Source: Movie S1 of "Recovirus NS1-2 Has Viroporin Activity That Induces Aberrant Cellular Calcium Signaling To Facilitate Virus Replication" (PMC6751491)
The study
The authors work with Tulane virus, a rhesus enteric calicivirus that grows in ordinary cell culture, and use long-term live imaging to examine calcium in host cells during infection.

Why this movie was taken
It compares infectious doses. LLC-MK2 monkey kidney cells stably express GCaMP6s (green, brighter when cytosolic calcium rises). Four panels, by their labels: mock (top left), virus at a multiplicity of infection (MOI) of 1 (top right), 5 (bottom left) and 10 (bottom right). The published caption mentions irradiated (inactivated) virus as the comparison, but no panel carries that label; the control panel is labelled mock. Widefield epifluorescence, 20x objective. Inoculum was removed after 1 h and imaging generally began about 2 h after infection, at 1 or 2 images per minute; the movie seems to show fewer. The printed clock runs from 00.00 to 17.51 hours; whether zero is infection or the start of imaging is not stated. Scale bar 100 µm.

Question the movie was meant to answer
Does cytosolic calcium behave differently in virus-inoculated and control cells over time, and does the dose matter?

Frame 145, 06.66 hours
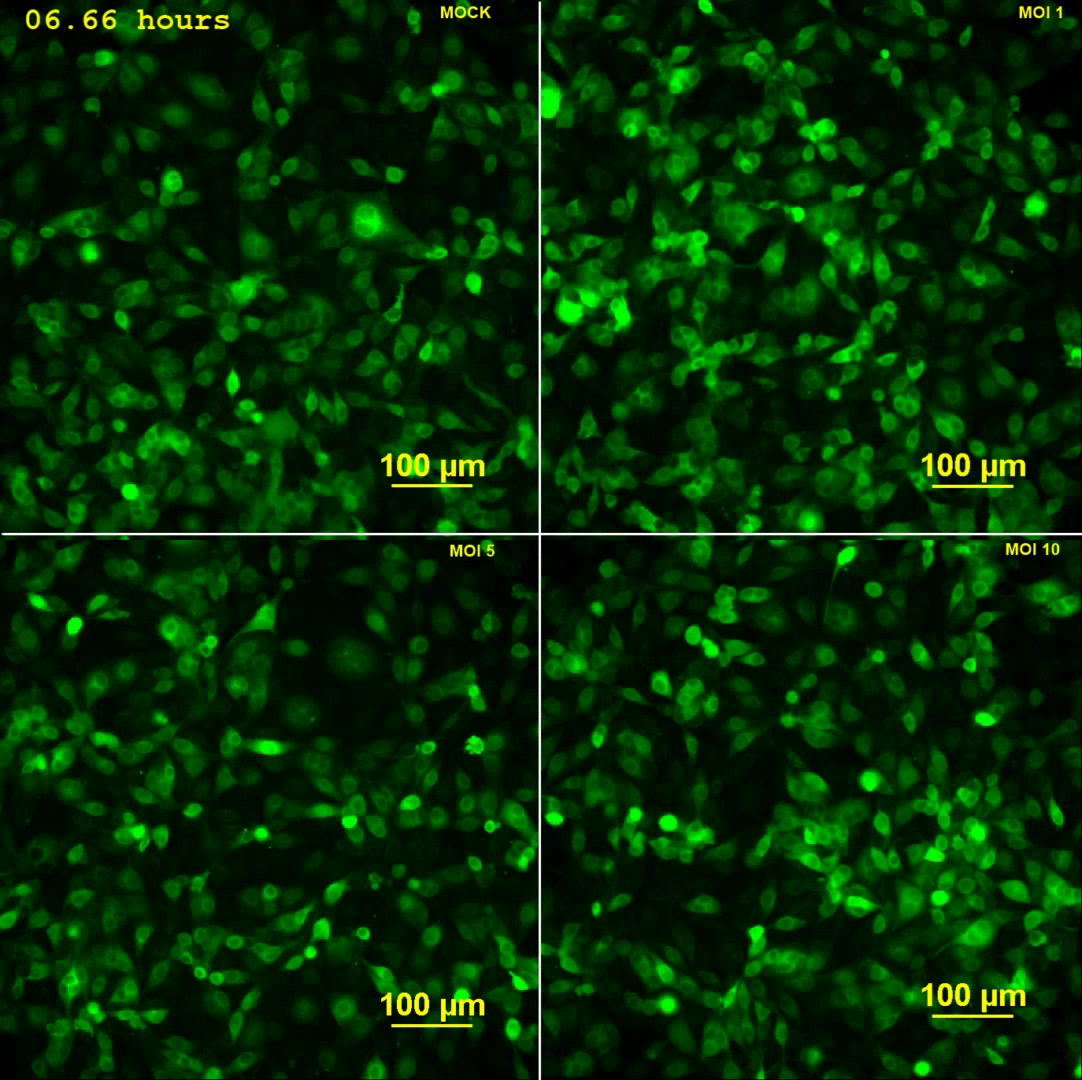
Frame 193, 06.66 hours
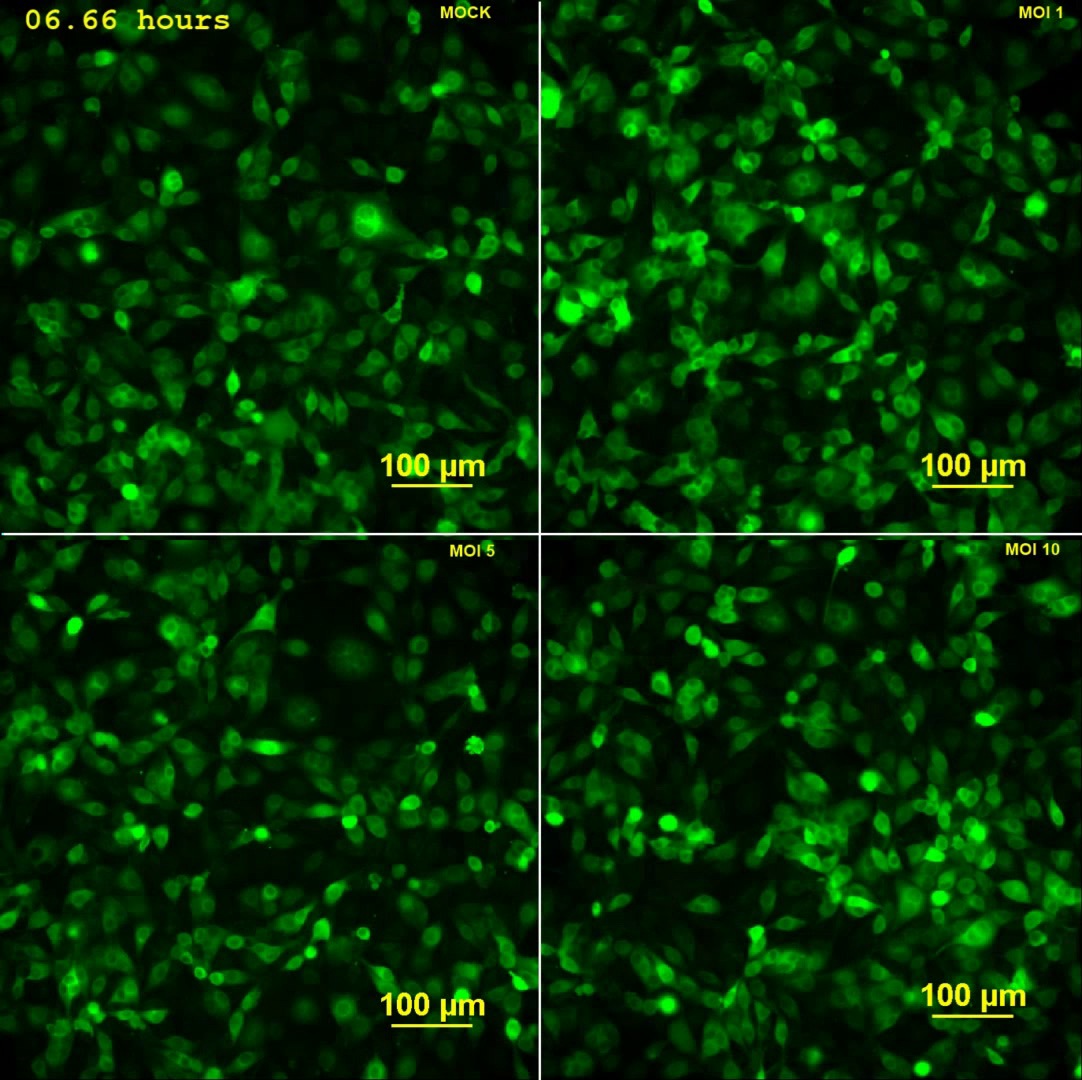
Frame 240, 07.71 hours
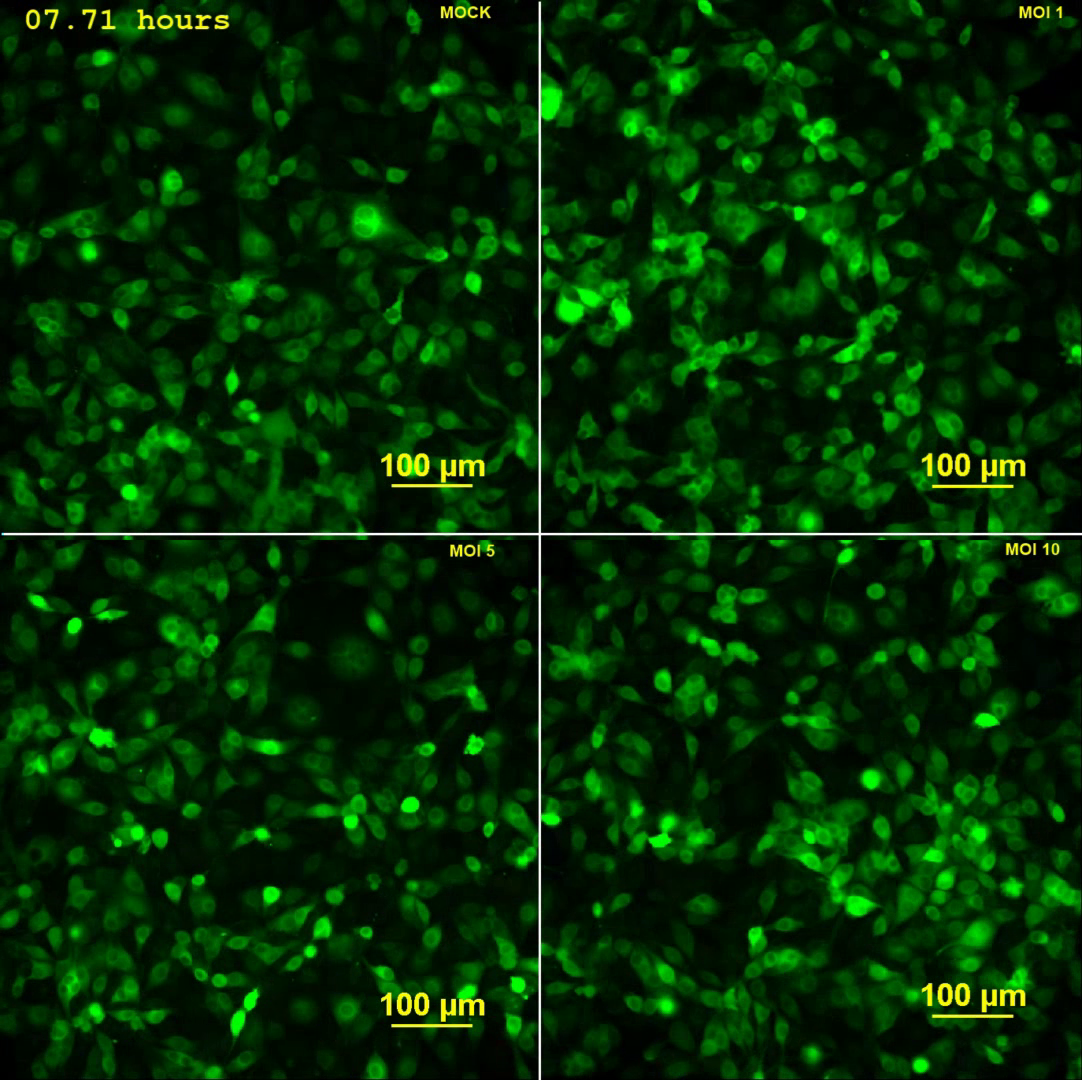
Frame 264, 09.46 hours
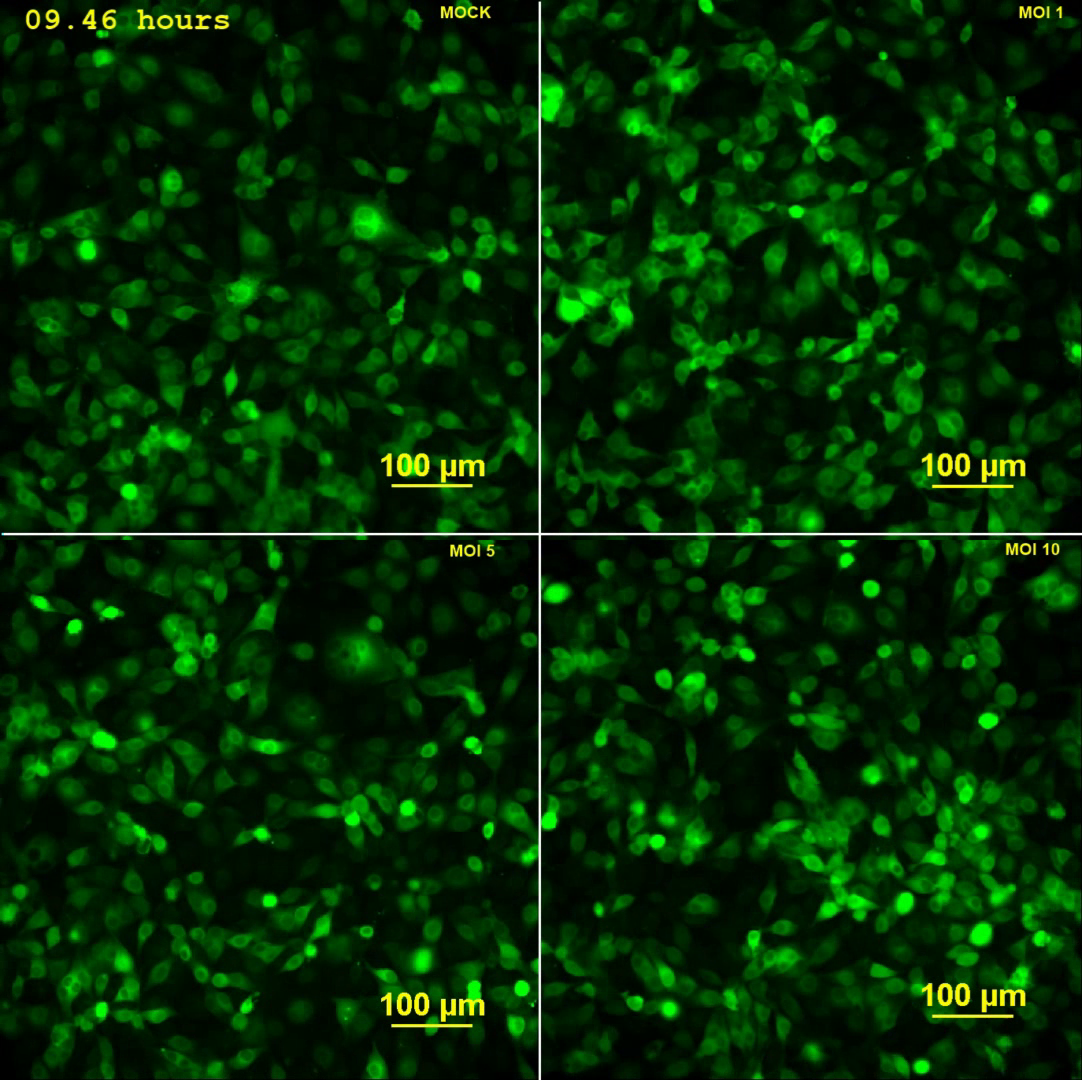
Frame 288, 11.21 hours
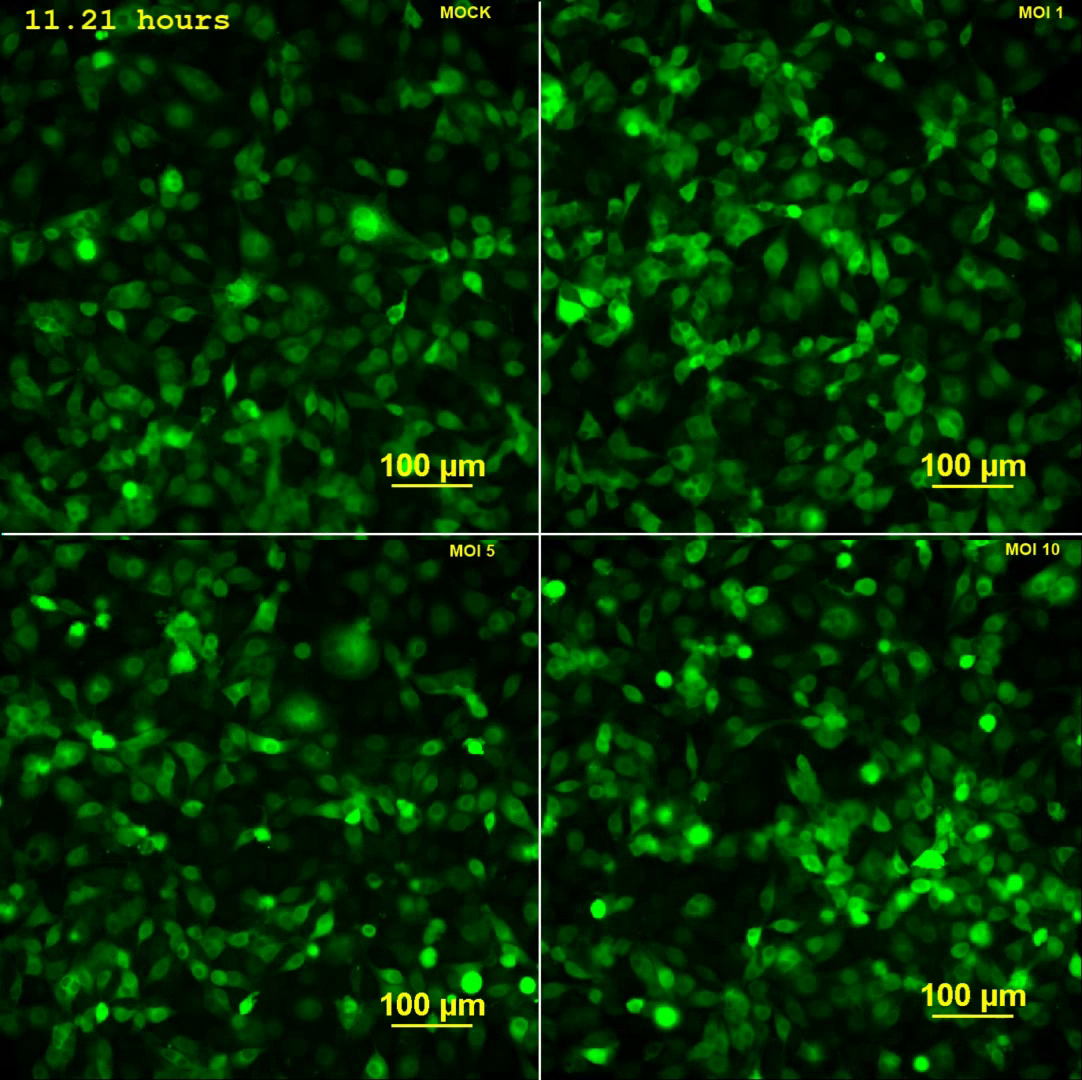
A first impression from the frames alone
Calcium events rise almost in proportion to dose instead of saturating, as if the effective MOI is far below the nominal one. Abrupt local brightenings counted in the notes total about 9 (mock), 15 (MOI 1), 57 (MOI 5) and 110 (MOI 10). With mock subtracted these are about 6, 48 and 101. If nominal MOI described infection, Poisson statistics would give about 63%, 99% and nearly 100% of cells infected, so the count should flatten between MOI 5 and 10. Instead it about doubles, and most MOI 10 cells still look near baseline at 17.51 hours. Inference: only a small fraction of nominal infectious units leads to a visible calcium response in these cells, or each cell must pass a genome-number threshold. The apparent shortfall at MOI 1 is too small a count to establish cooperativity. Caveats: events are not cells, there is one field per dose, and repeat responders or local spread could inflate MOI 10.

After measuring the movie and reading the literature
Calcium events track virus dose, but only roughly
Monkey kidney cells given more Tulane virus show more large calcium brightenings, but one field per dose cannot tell a plateau from a doubling between the two highest doses; in a separate stained field only 30 of 126 cells showed clear viral protein although nearly all should by the nominal dose.

Does calcium activity keep rising with dose, as it would if most of the nominal inoculum led to no response? The movie cannot settle this: it has one field per dose, no infection stain, and about 51 distinct images 21 minutes apart, with frames 92-230 frozen.

The raw count is repeatable. A motion-tolerant detector gave 9, 12, 64 and 96 events for mock, MOI 1, 5 and 10, close to the first reader's. But above mock, MOI 10 exceeded MOI 5 only 0.94- to 1.66-fold depending on threshold, and spatial bootstrap intervals included both a plateau and a doubling. By cells, 35 of 161 and 43 of 154 went beyond the mock range (p = 0.24), and MOI 1 did not differ from mock. Sustained brightenings rose from 46 to 80, many of them cells rounding or swelling. Brightenings gone by the next image did not rise (26 v 15, p = 0.12). So part of the increase is cell damage.

The paper contradicts proportionality for spikes: they saturate at MOI 5, and MOI 1 lies clearly above controls (Fig. 1H). That figure uses 1-2 images per minute and a 5% criterion, so it counts spikes this movie cannot show. It scores at least 30 cells per condition, and spikes per scored cell is not the fraction of cells infected.

The idea of a low infected fraction has one independent support. In Movie S2, at nominal MOI 5 and 12 h, 30 of 126 nuclei were VPg positive after background subtraction (17-29% across cutoffs; 28% and 17% in the two halves), where Poisson predicts about 99%. Loss of infected cells in fixing, or weak staining, could lower this, and it is a single field. A further test went against the link from calcium to infection: VPg-positive cells had larger absolute swings (14/37 v 6/52), but they are brighter, and relative activity was not significantly different (p = 0.12). Calcium responders therefore cannot stand in for infected cells here.

Movie S3 repeats excess events over mock, absent with BAPTA, and coarser sampling from 10 to 40 minutes hardly changed responder sites; finer intervals are untested.

Related rotavirus work already shows infected-cell number, onset and spike number depending on dose. Dose dependence is ordinary, proportionality is not established, and multi-hit infection is unsupported. What is left is one count suggesting that nominal MOI overstates infected cells at 12 h in that field. Its cause is unknown. Staining replicate fields at each dose would test it.

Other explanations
A. Sampling and thresholding hide most spikes. Movie: one image per 21 min; paper: 1-2 per minute, any step over 5%. For: Fig. 1H has MOI 1 clearly above mock (roughly 85 v under 10 spikes per cell by eye) while the movie does not. Against it being everything: coarsening Movie S3 from 10 to 40 min cut events from 84 to 67-70 and left sites near 50, but intervals under 10 min are untested, and sampling does not explain VPg-negative cells. Contributor, 0.5 (not exclusive).
B. Dose acts on timing and severity. For: Fig. 1I; sustained events and track loss rise with dose. Against: it does not explain VPg staining. Contributor 0.5, alone 0.25.
C. Field-to-field variation. One field per dose; tile intervals 0.4-3.4; VPg 28% v 17% between halves of one field. As sole cause of the 5-to-10 rise, 0.35.
D. Genome-number threshold (multi-hit). MOI 1 falls below linear at some settings, but linear deviance is only 0.7-4.7 for loose counts. Not directly tested; 0.1.
E. Repeat responders or local spread. Repeats: 14 of 37 sites at MOI 5, 18 of 49 at MOI 10, similar at both doses. Spread was not measured.

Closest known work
Nearest opened: PMC6658527 (rotavirus calcium, passages). Same: RV-positive cell number rises with MOI 0.1, 1 and 10, and lower MOI gives later, fewer and smaller spikes. Different: virus, cell line, doses. PMC6751491 (source, opened passages): same experiment, reports saturation at MOI 5, no effective MOI found. PMC12172428 (Tulane virus and BTP2, opened passages): uses MOI 1 and 10, no infected fraction in passages read. PMC10790754 (intercellular calcium waves, abstract only) and PMC11197921 (low PFU-to-particle ratios, abstract only) are background.
Left as new: a single count, 30 of 126 cells VPg positive at nominal MOI 5, from a published image.

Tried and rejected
Calcium activity as a mark of infection: came out against. Absolute swings were commoner in VPg-positive cells (14/37 v 6/52; 22/48 v 26/91 at a lower cutoff), but brightness-scaled activity was not different (p = 0.12). Transient events falling with dose: 26 v 15, p = 0.12, not shown. Strict proportionality: intervals include 1. Nominal Poisson saturation of events: poor fit, with dependence caveats. Drift and duplicated frames as the source of events: excluded. Coarse sampling as sole reason for few responders: not supported above 10 min. First VPg count inflated: a check included scale-bar marks and edge background; a check lowers 32% to 24%. A check was a failed script with no result.

